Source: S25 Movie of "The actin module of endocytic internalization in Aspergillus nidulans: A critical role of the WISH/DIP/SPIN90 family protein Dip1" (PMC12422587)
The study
The authors tag F-actin reporters and endocytic proteins with fluorescent proteins, film living hyphae (tubular cells that grow at their tip), and delete or inactivate individual genes to test what each does in actin organisation and endocytosis.

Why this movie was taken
It is part of the analysis of a strain lacking Dip1 (dip1Δ), a WISH/DIP/SPIN90 family protein that activates the Arp2/3 complex without a pre-existing filament. The on-screen label reads "Dpn1-ablated", apparently a slip for Dip1. One hyphal tip cell is shown in a single panel, tip at the top. The signal is Lifeact-GFP, which reports F-actin, displayed in inverted grey (darker means more F-actin). In this fungus F-actin can occur in cortical endocytic patches, in cables, in septal rings and in the Spitzenkörper, a vesicle cluster under the apex. The caption gives 1 frame per second; the printed clock, in seconds, runs from 1 to 143, although the file has 118 frames. No scale bar is visible.

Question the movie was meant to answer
How is F-actin distributed in a hyphal tip lacking Dip1, and how does it change over time?

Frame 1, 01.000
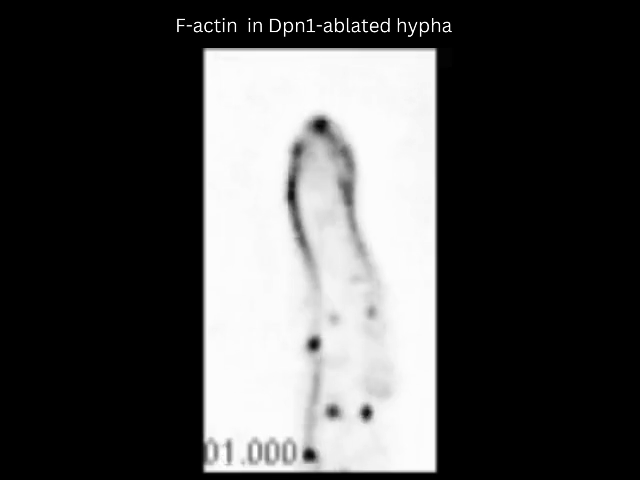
A hypha of Aspergillus nidulans grows only at its apex, where secretory vesicles gather in the Spitzenkörper, travel along actin cables and fuse with the membrane. Just behind, a collar of endocytic patches normally retrieves membrane and proteins for recycling to the tip. Each patch is a short-lived burst of branched F-actin built by Arp2/3, which usually needs an existing filament to branch from. Dip1 can activate Arp2/3 without one and so supply the first filaments; in fission yeast its loss cuts patch initiation about fourfold, while the patches that do start hold more actin (PMC7707826). The movie tests what F-actin this hypha can still build without it, and how that actin turns over.

The mutant clearly still polymerises actin and keeps it polarised. Lifeact-GFP marks a strong focus at the apex, probably Spitzenkörper actin, and nearly continuous, uneven F-actin running from it along both flanks. A collar in a hypha of this study with no mutation named also looks nearly confluent with Lifeact, but it is a short band set back from the apex, so the unusual features here are the length of the linings and their reach to the apex. They could be cortical cables or bundles, or crowded patches that are not resolved; tropomyosin-GFP, a cable marker, lines the apex and both flanks in another hypha of this mutant, which favours cables. Farther back, only a few F-actin foci remain, several of them large and intense, with a faint strand running along one side. They are probably endocytic patches, few but actin-rich, as scarce initiation would predict, but one frame cannot show their lifetimes.

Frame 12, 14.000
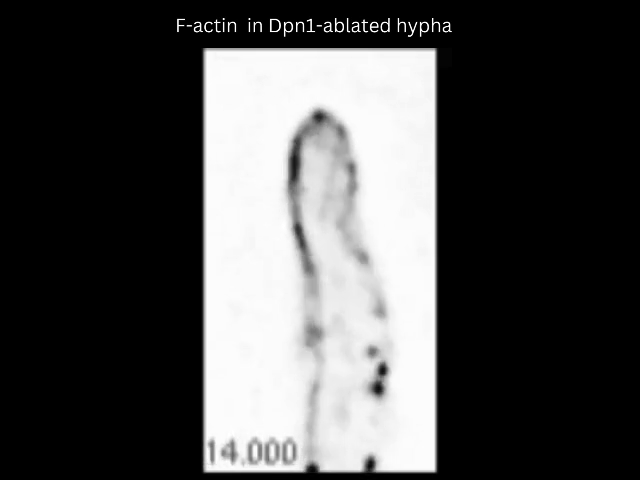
Actin behind the tip is turning over within seconds, so losing Dip1 has not frozen assembly or disassembly. The two inner rear foci fade over about 5 s. The strong focus on the strand-bearing flank holds for at least 7 s, then spreads abruptly into a weak smear between 8 and 9 s, as if its compact network were being dismantled or had come apart.

The opposite flank shows the reverse: a broad F-actin haze contracts from about 6 s and resolves into two intense foci by 14 s. A wild-type patch would be expected to grow from a point; here loose filaments may gather first and later serve as primers for Arp2/3 branching, although movement into focus could contribute. That makes the earlier "scarce patches" reading incomplete, since some actin collects outside compact foci.

Cortical F-actin nearer the tip persists but rearranges into uneven segments, which favours dynamic bundles or a meshwork over fixed cables. The apical focus remains.

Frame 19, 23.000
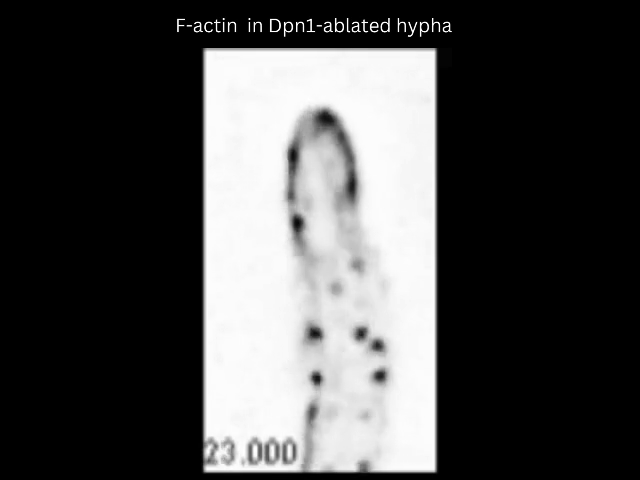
Diffuse F-actin is repeatedly condensing into compact foci, which strengthens the loose-filaments-first idea. The smear on the strand-bearing flank becomes an intense focus between 15 and 17 s and still holds at 23 s. It forms where the earlier focus dispersed, so that dispersal was probably not a finished endocytic event; the site may keep its coat or leftover filaments that prime Arp2/3 again. On the opposite flank, one of the paired foci is lost or merges within a second, while haze beside the survivor tightens into a focus by 23 s.

The strand's forward end is replaced by a focus between 21 and 23 s, and nearer the tip this flank's lining breaks into foci as its rear part fades. Bundles may therefore feed patches, though independent assembly there is possible. Meanwhile the opposite subapical lining strengthens. Not every focus starts as haze: an inner one brightens from a faint spot from about 18 s. With several foci now present together, the "few patches" reading was too strong.

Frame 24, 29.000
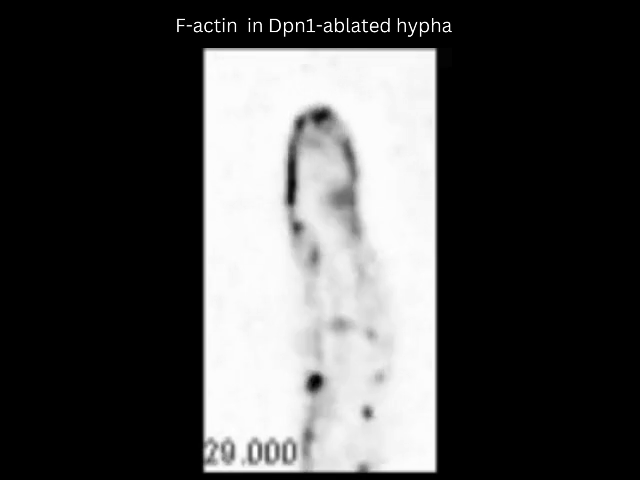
Patches behind the tip now complete visible assembly and disassembly cycles, so the Dip1-lacking hypha can take compact F-actin apart on a scale of seconds. The flank focus that condensed by 17 s weakens from 24 s and is gone by 28 s, lasting roughly 10 s. Its neighbour, which replaced the strand's end, keeps growing and darkens, while the older opposite foci shrink and another there strengthens by 26 s. Each site thus runs its own clock.

A faint inner focus moves rearward from 23 to 25 s, then by 26 s a weak transverse band spans the gap between the fading flank focus and the focus opposite it. As both ends dim, the band thickens centrally by 29 s. A filament bundle linking the two sites, or drawing in actin they release, fits this better than one vesicle in transit; an internalised vesicle still carrying actin, or refocusing, remains possible.

Nearer the tip, one flank's lining consolidates, and haze behind it tightens into a focus by 28 s, another haze-first case. The other flank's lining thins as haze spreads inward, so the collar region remodels without settling into discrete patches.

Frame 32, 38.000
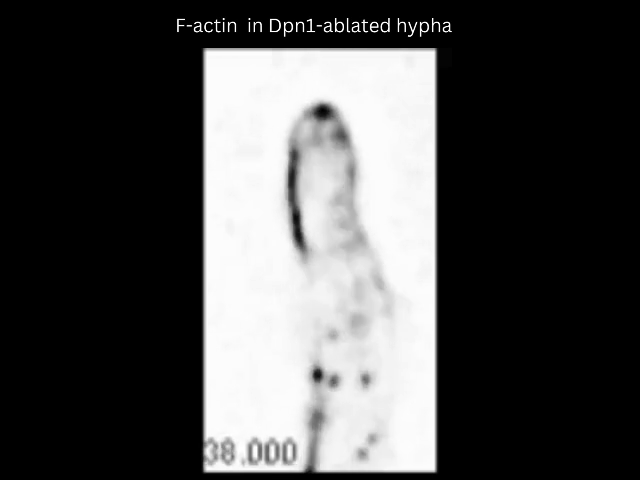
The subapical actin becomes strongly one-sided. On one flank the two foci behind the lining are gone by 32 s, and the lining extends rearward through their zone to form one long band by 38 s, so that "haze-first" focus may have been a step in building the lining rather than an endocytic patch. A persistent, lengthening band fits bundled or meshed filaments better than separate patches, though crowded patches remain possible. The opposite lining weakens, and its inner haze disperses without condensing, so haze does not always lead to a focus. The apical focus persists.

Farther back, the transverse band contracts into a round focus by 32 s, stays put until 36 s, then weakens; this favours local filament gathering over the travelling-vesicle idea. The large flank focus elongates, rounds up by 34 s, then shrinks but survives to 38 s, at least 15 s in all, while the strand behind it strengthens. An opposite focus is lost by 34 s and another appears by 38 s, so turnover continues with uneven lifetimes.

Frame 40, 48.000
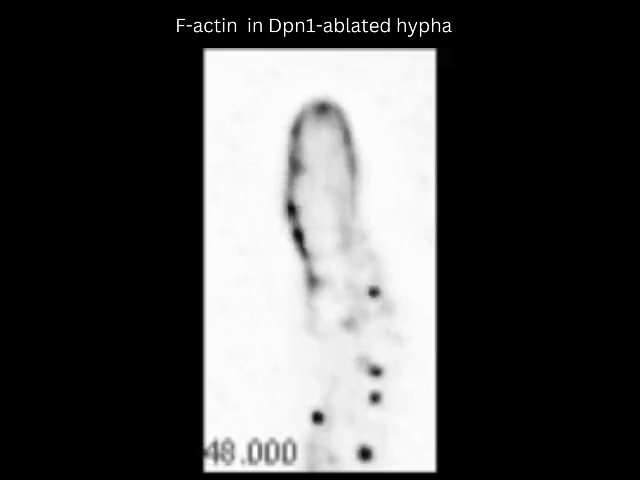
The apical actin loses its compact form, so this pool is labile as well: the strong apical focus persists to 40 s, is diffuse by 42 s, and returns only weakly. As it falls, the opposite flank's lining strengthens a little, giving a near-continuous actin horseshoe by 43 s that then fades. Actin may be redistributing between the Spitzenkörper and cortex, but the coincidence doesn't show transfer.

The long flank band thins from its front while its rear end keeps moving back, so its dense part travels away from the apex, whereas the apex itself creeps forward. Cables in this fungus elongate from the tip, and their filaments move rearward (PMC4860496), so bundles sliding or treadmilling rearward would explain this better than fixed patches. The band breaks into foci by 48 s, so crowded patches, or a bundle feeding patch assembly, remain possible.

Behind the tip, the large flank focus disperses by 40 s, having lasted about 17 s, and its strand frays into haze. A focus appears within this haze, slightly farther back, by 45 s and is intense by 47 s, again consistent with leftover filaments priming Arp2/3. Yet several opposite-flank foci grow from faint points within 2–4 s without obvious haze, so patch assembly without Dip1 probably has more than one route, though preassembled filaments below detection could still prime them.

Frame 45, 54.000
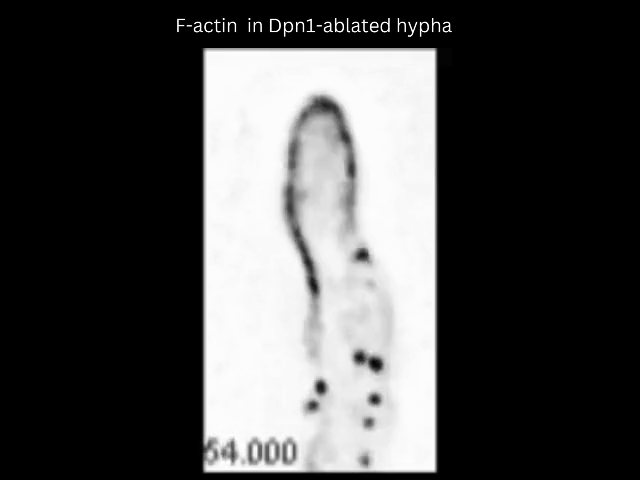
The long flank band re-forms: its foci give way to one smooth band by 53 s that reaches farther back. Its breakup was therefore reversible, which favours a bundle or mesh with shifting local density over one being used up to build patches, although crowded patches could also blur together. The compact apical focus disperses again by 49 s, then apical actin returns as a broad cap by 53–54 s, just as the opposite lining peaks at 53 s, completing a second horseshoe. The rise is modest, since display contrast alone darkens the whole frame at 54 s, and the long band stays thinner than it was at 40 s. Apex and opposite lining may share a supply, but the three pools do not simply rise together.

Behind the tip, patch turnover continues. Haze beside an established focus condenses into a partner by 51 s, while another focus grows from a faint point from 51 s. A focus just behind the opposite lining becomes intense within about 1 s. On the band's side, a focus creeps forward, then jumps tipward between 52 and 53 s, trailing actin that becomes a second focus. This may be an internalised patch leaving a primed site, or a new neighbouring patch.

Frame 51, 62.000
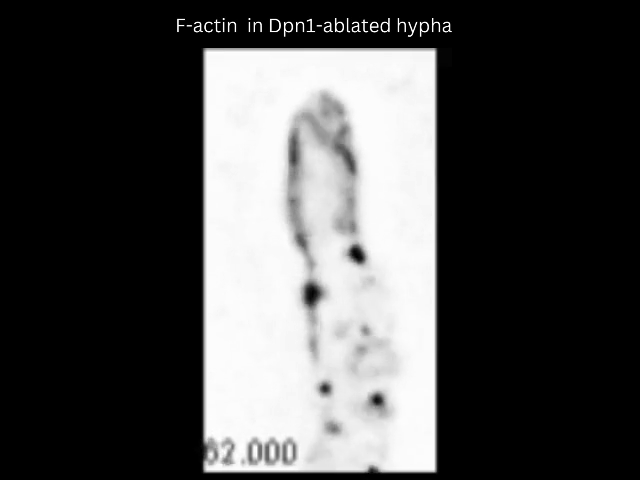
The long flank band now makes the clearest case for preassembled actin feeding a patch. It first stretches rearward as a continuous strand, then a hazy swelling on it at 60 s becomes an intense focus by 62 s as the strand thins on both sides. Arp2/3 may be branching from these bundled filaments, although local bundling or collapse could also concentrate actin there. Foci also bead along a long, one-sided flank cable in another hypha of this study with no mutation named, so this association is probably not created by losing Dip1; without Dip1 it may simply matter more.

The apical cap loosens again. A spot beneath it at 57 s lengthens rearward into an inner strand, which by 62 s crosses the dome obliquely to the opposite flank's lining. This is probably a cable or bundle growing or swinging from the apical pool.

Farther back, the paired foci separate and fade unevenly by 60 s, leaving weak, partly ring-like haze by 62 s, whereas the focus behind the opposite lining enlarges and persists. The focus that jumped tipward earlier stays nearly in place while its trailing partner disperses by 58 s, which favours a neighbouring patch over a departing vesicle.

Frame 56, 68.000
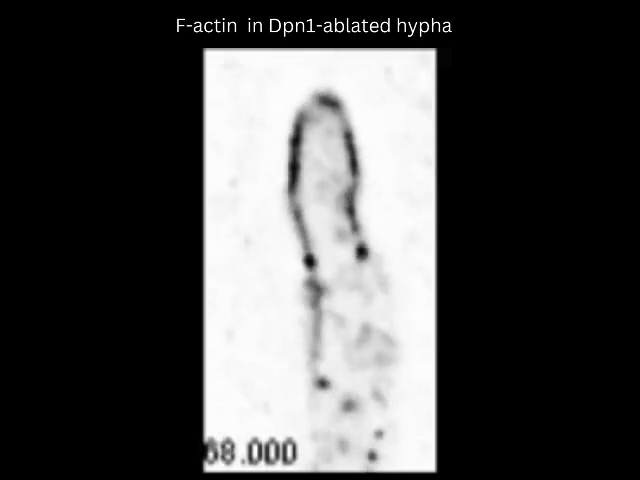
The inner strand appears to join the cortical actin, giving the most direct support so far that the linings contain bundles. Between 62 and 64 s it withdraws from the dome and lies against the opposite flank, whose patchy lining then fills in along its length by 65 s. Lateral capture and bundling could do this quickly, though new polymerisation probably adds actin too. A compact apical cap returns by 68 s, completing a third horseshoe. The flank linings, however, are densest at 64–65 s and hold or thin slightly afterwards; the general darkening from 65 s is mostly display contrast, so the apex recovers as the linings pass their peak.

The patch on the long strand begins to shrink at 64 s and is ragged haze by 65–66 s, with a short inward branch. The strand behind it survives, so forming the patch did not use it up. Just ahead, the band's rear end condenses into a separate focus by 68 s, again placing patch assembly next to bundled actin. The focus behind the opposite lining persists, now joined to it but weaker, while a rear focus fades over about 4 s, so patch lifetimes remain uneven.

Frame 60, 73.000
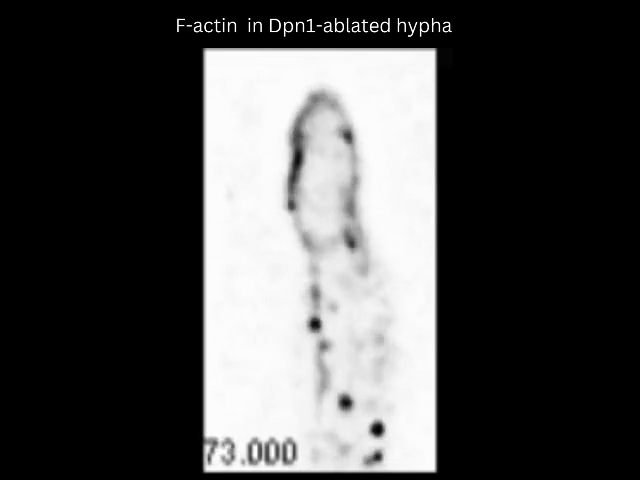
One flank's subapical actin and the apical cap fall while patches farther back strengthen, so the regions can change in opposite directions. The horseshoe holds to 71 s, ending in a focus on each flank. By 73 s the apical cap has dispersed and the opposite lining has faded to a few remnants, but the long band keeps its density and only shortens. Both end foci are lost or displaced, and a faint arch spans the hypha at their level. The arch may be a cable or actin released from these foci, though cortex entering focus is possible. The near-synchronous loss at apex and opposite flank would suit linked bundles losing actin or attachment together.

On the long strand, a patch grows from a faint point at 69 s to an intense focus by 73 s as the strand turns beaded, another patch arising on preassembled actin. An inner rear haze tightens between 70 and 71 s, while its neighbour grows from a point by 70 s, so both assembly routes run side by side. The opposite ring-like haze disperses without making a compact patch.

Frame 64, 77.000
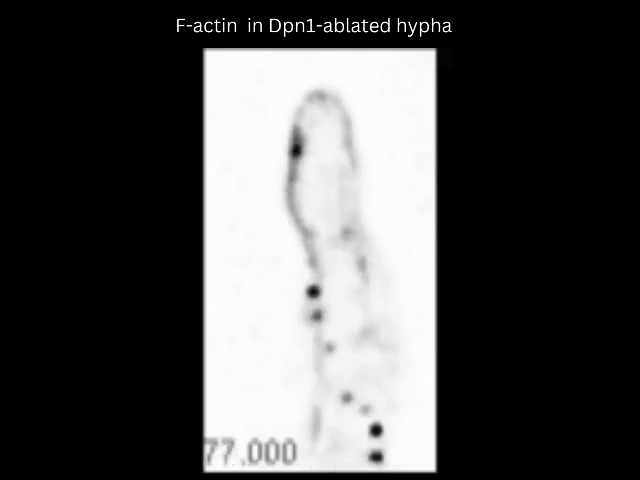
The subapical actin stays one-sided: the opposite lining is down to about half its earlier F-actin by 74 s and remains faint, and the apex remains weak, but the long flank band keeps its actin and concentrates part of it into one site. The band stays broad and dense to 75 s. By 76 s an intense focus with an inward bulge has formed near its front, and by 77 s a narrower lining runs from it back to the patches. Arp2/3 may be branching there from bundled filaments, but contraction or collapse of the bundle fits too. The general paling from 75 to 77 s lightens the printed clock equally, so it reports display contrast rather than further loss of actin.

Two patches on the strand show independent clocks: the bead ahead becomes an intense patch by 75 s as its older neighbour fades, lasting about 5–7 s in all. On the opposite flank, the end focus jumps rearward by 74 s, or is replaced there, then weakens from 76 s. The arch fades without becoming a stable cable, favouring a transient structure. Farther back, an inner patch shrinks while the rearmost irregular actin compacts and its neighbour persists.

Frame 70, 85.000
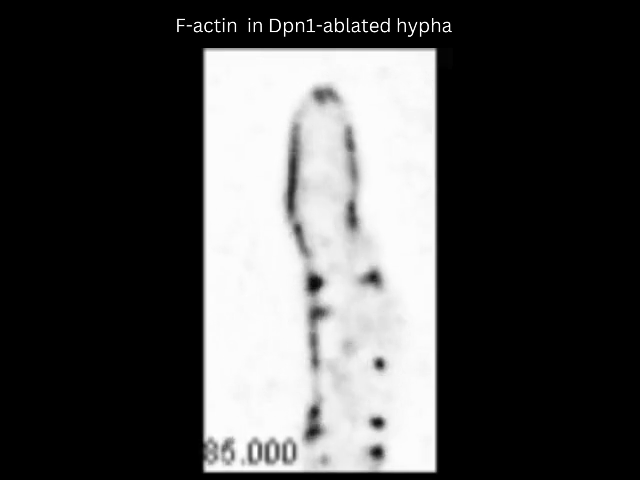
The opposite lining partly rebuilds after the apex recovers, giving a fourth, weaker horseshoe. Apical F-actin returns by 79 s, whereas the opposite lining stays faint until about 82 s and by 84–85 s regains only about 60% of its level at 53 and 64 s, so the pools don't always rise together. The long band had not collapsed. Its intense focus spreads back into it by 79 s, and its dense part then shifts rearward and smooths into a longer band. That favours bundled or meshed filaments that redistribute and move away from the tip over an Arp2/3-built patch there.

On the strand, the fading older patch regrows into a compact focus by 82 s, so its earlier dimming wasn't the end of activity at that site. It loosens inward by 85 s, while its front neighbour has now lasted about 10 s. The strand behind becomes beaded, and two rear foci strengthen on it from 82 to 85 s, again linking patches with preassembled actin. Across the hypha, haze at 82 s condenses into an irregular focus, while another focus grows from a faint point, keeping both assembly routes in view.

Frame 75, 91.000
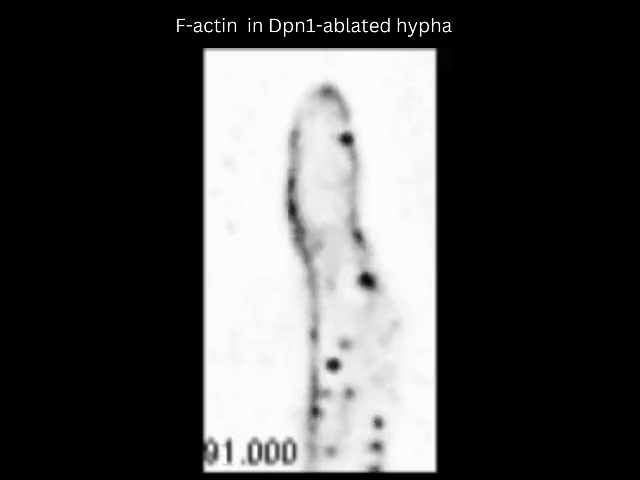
Cortical actin moves rearward along both flanks while some patches disassemble and others build up. Between 85 and 91 s the densest part of each lining shifts back by about a third of a hyphal width, with the front of the long band thinning behind it, while foci farther back hold their places. Bundles sliding or treadmilling away from the apex would do this; a wave of assembly and loss could look alike. The front patch on the strand stays compact to 86 s, then is gone by 87 s after about 12 s. The strand remains, now continuous with the long band, so the patch can be dismantled without removing the adjacent bundle. The rear beads later smooth out. On the opposite flank, the lining reaches the irregular focus by 88 s; that focus condensed before this contact and stays intense to 91 s, so the bundle need not have seeded it.

An inner patch grows from a faint point at 86 s to an intense focus by 90 s, while its neighbour stays weak. Slow, then strong growth fits autocatalytic Arp2/3 branching after limited priming, though depth could contribute. By 90 s a compact focus also stands out on the thinning opposite lining near the tip, so the collar can form at least one discrete, patch-like structure without Dip1. The apical focus weakens by 91 s.

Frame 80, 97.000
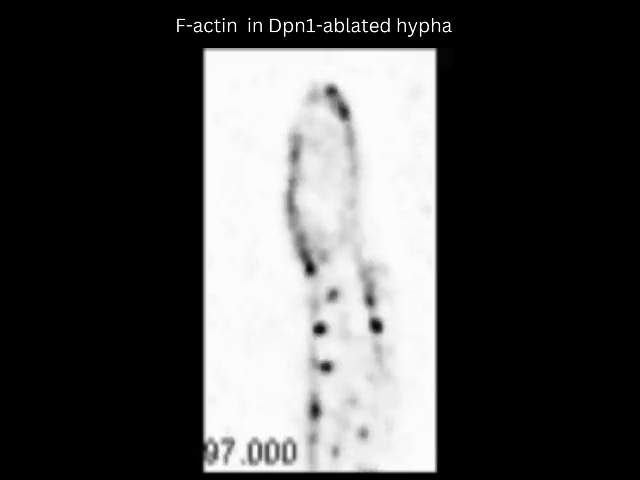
Patch assembly shifts to sites along the flank strands as actin between them thins, again placing new patches on preassembled filaments. On the opposite flank, actin first extends rearward from the irregular focus, then a focus appears on this extension at 94 s and is intense by 96 s, while the older focus loosens into haze. Beside the long strand, another grows from a faint point at 94 s to full intensity by 96 s. The long band now ends in a dense focus as its front thins, which could reflect bundle collapse, rearward movement or local branching.

An inner patch builds from haze within about 3 s and weakens by 97 s; its fainter neighbour drifts tipward and fades, perhaps an abortive or internalised patch. The larger inner patch begins shrinking after about 10 s.

The near-tip focus advances toward the apex by 94 s. Another stands behind it at 96 s and is no longer separate at 97 s, when an intense, elongated mass occupies the apical shoulder ahead of where it lay. It may have joined that mass or simply been lost. That weakens my discrete collar-patch reading and allows for moving condensations of bundled actin.

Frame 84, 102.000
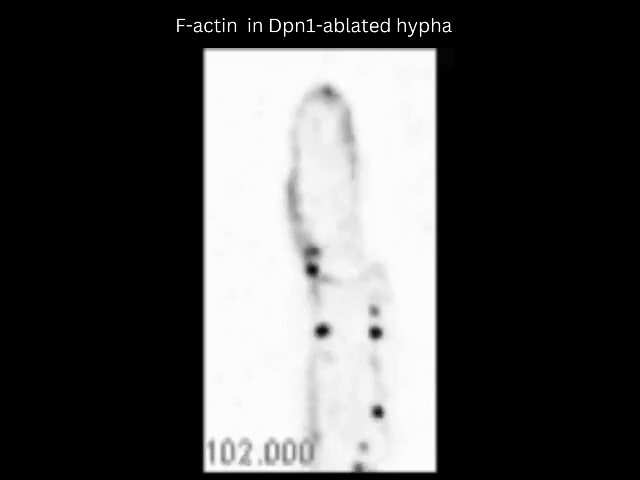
Actin foci behind the tip are coming apart in two ways, which probably separates true patches from bundle condensations. The larger inner patch, growing since 86 s, stays compact as it shrinks from 97 to 99 s and is almost gone by 101 s, about 14 s in all, as expected when an Arp2/3 network is dismantled. The spindle-shaped focus farther back on the long strand instead smears along it within 1 s at 98 s, leaving the strand intact, so it was more likely bunched filaments.

On the opposite flank, a new patch grows from a faint point at 98 s to high intensity by 101 s, at the end of a strand that then fades, consistent with priming by existing filaments.

Near the tip, the shoulder mass draws into the apical actin, which is strongest at 98–101 s, and at 99 s a compact focus lies just beneath the apex but is gone by 101 s. Foci moving forward may be feeding the apical pool, which supports moving condensations, though loss in place is possible. The long band then thins from its front, but its dense rear focus persists and gains a neighbour by 101 s. A faint arch extends across from there at 102 s, as before.

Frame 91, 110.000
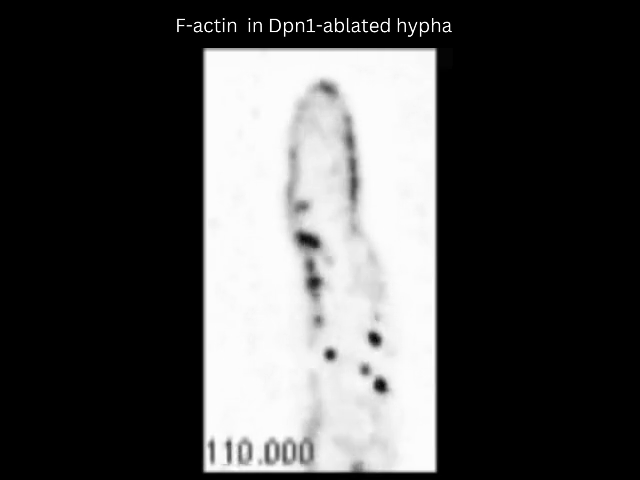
The foci at the rear of the long flank band seem to gather nearby filaments, which favours bundle condensation over ordinary patches. The arch shortens to a stub on the rear focus by 103 s and merges with it by 105 s as that focus enlarges, probably by collapse onto it; this weakens my earlier idea that an arch is actin released from foci. The band thins, its front focus becomes a thick bar, and by 110 s the rear one has broken into beads along the strand.

The patches behind behave differently. One compacts from faint haze at 103 s and is intense by 108 s, while the older patch just ahead shrinks in place and is nearly gone by 110 s. On the opposite flank another patch, with a weaker neighbour, appears by 108 s where a faint strand had lain, as the older rear patch fades.

Subapical polarity reverses: the opposite lining strengthens from the apex rearward and turns beaded, so neither flank permanently holds more F-actin.

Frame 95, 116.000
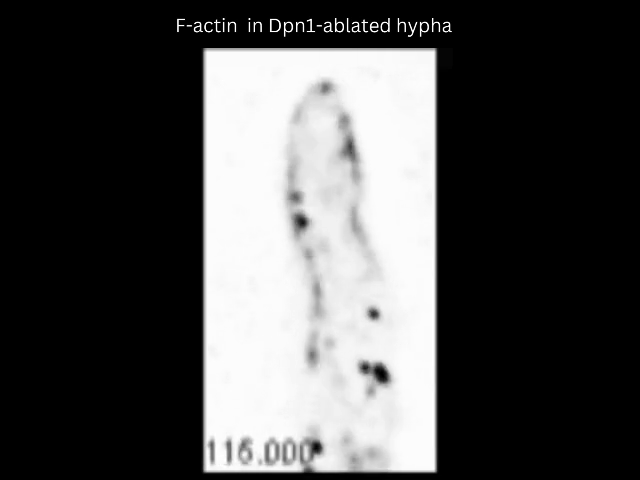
Patches behind the tip go through clear turnover, while the actin along the flanks mostly moves, spreads or bunches. On the opposite flank, a faint point at 110 s becomes a compact patch by 112 s and holds to 116 s; the older patch just behind it is intact at 113 s but gone at 114 s. The inner patch, probably the one begun near 103 s, dims in place from 112 s, leaving a trace. Disassembly can therefore be gradual or abrupt, though a patch leaving focus could look abrupt. The rearmost pair draws together as its larger member creeps tipward and persists.

On the long band's side, the thick bar loosens at 112 s, then recompacts slightly nearer the tip, again more like a shifting condensation than one endocytic event. The beads behind it smooth into a strand that extends rearward, and a focus forms at its end by 116 s, possibly seeded by those filaments. The apical cap shrinks and the opposite lining breaks up, leaving a dense segment near the tip.

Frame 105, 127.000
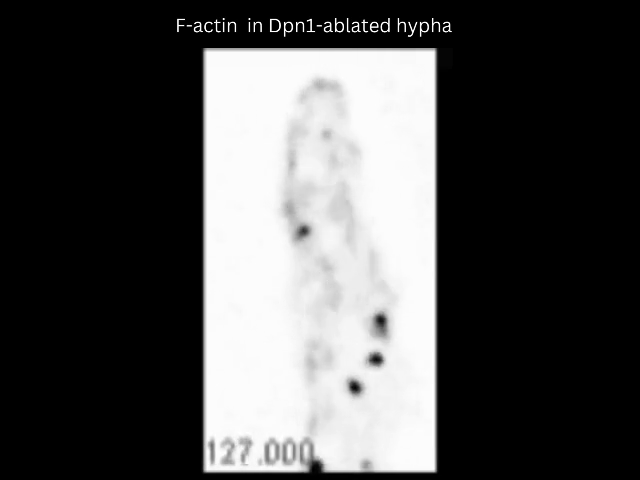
The hypha loses its remaining strong cortical lining while patches farther back are rebuilt, again separating the two actin systems. The opposite lining is continuous to 119 s, shortens to a segment near the tip by 121–123 s, and is largely gone by 126 s, leaving an inner spot and patchy haze by 127 s; much of the sudden paling at 120 s is display contrast. Bundles may have disassembled or left the cortex, though a focus shift could contribute. The long band, already thin, hardly changes.

On the long band's side, the dense focus stays compact in place to 126 s, then shrinks. This is more patch-like than the shifting condensation I favoured. By contrast, the focus at the strand's end had smeared into the strand by 118 s, so it was probably bunched filaments.

On the opposite flank, the patch begun at 110 s fades over about 5 s. Haze close to its site appears by 124 s and becomes intense between 126 and 127 s. Behind it, the large patch weakens by 121 s and regrows by 124 s, while its rear neighbour loosens into a short strand that recondenses by 126–127 s. Leftover filaments probably prime renewed Arp2/3 branching.

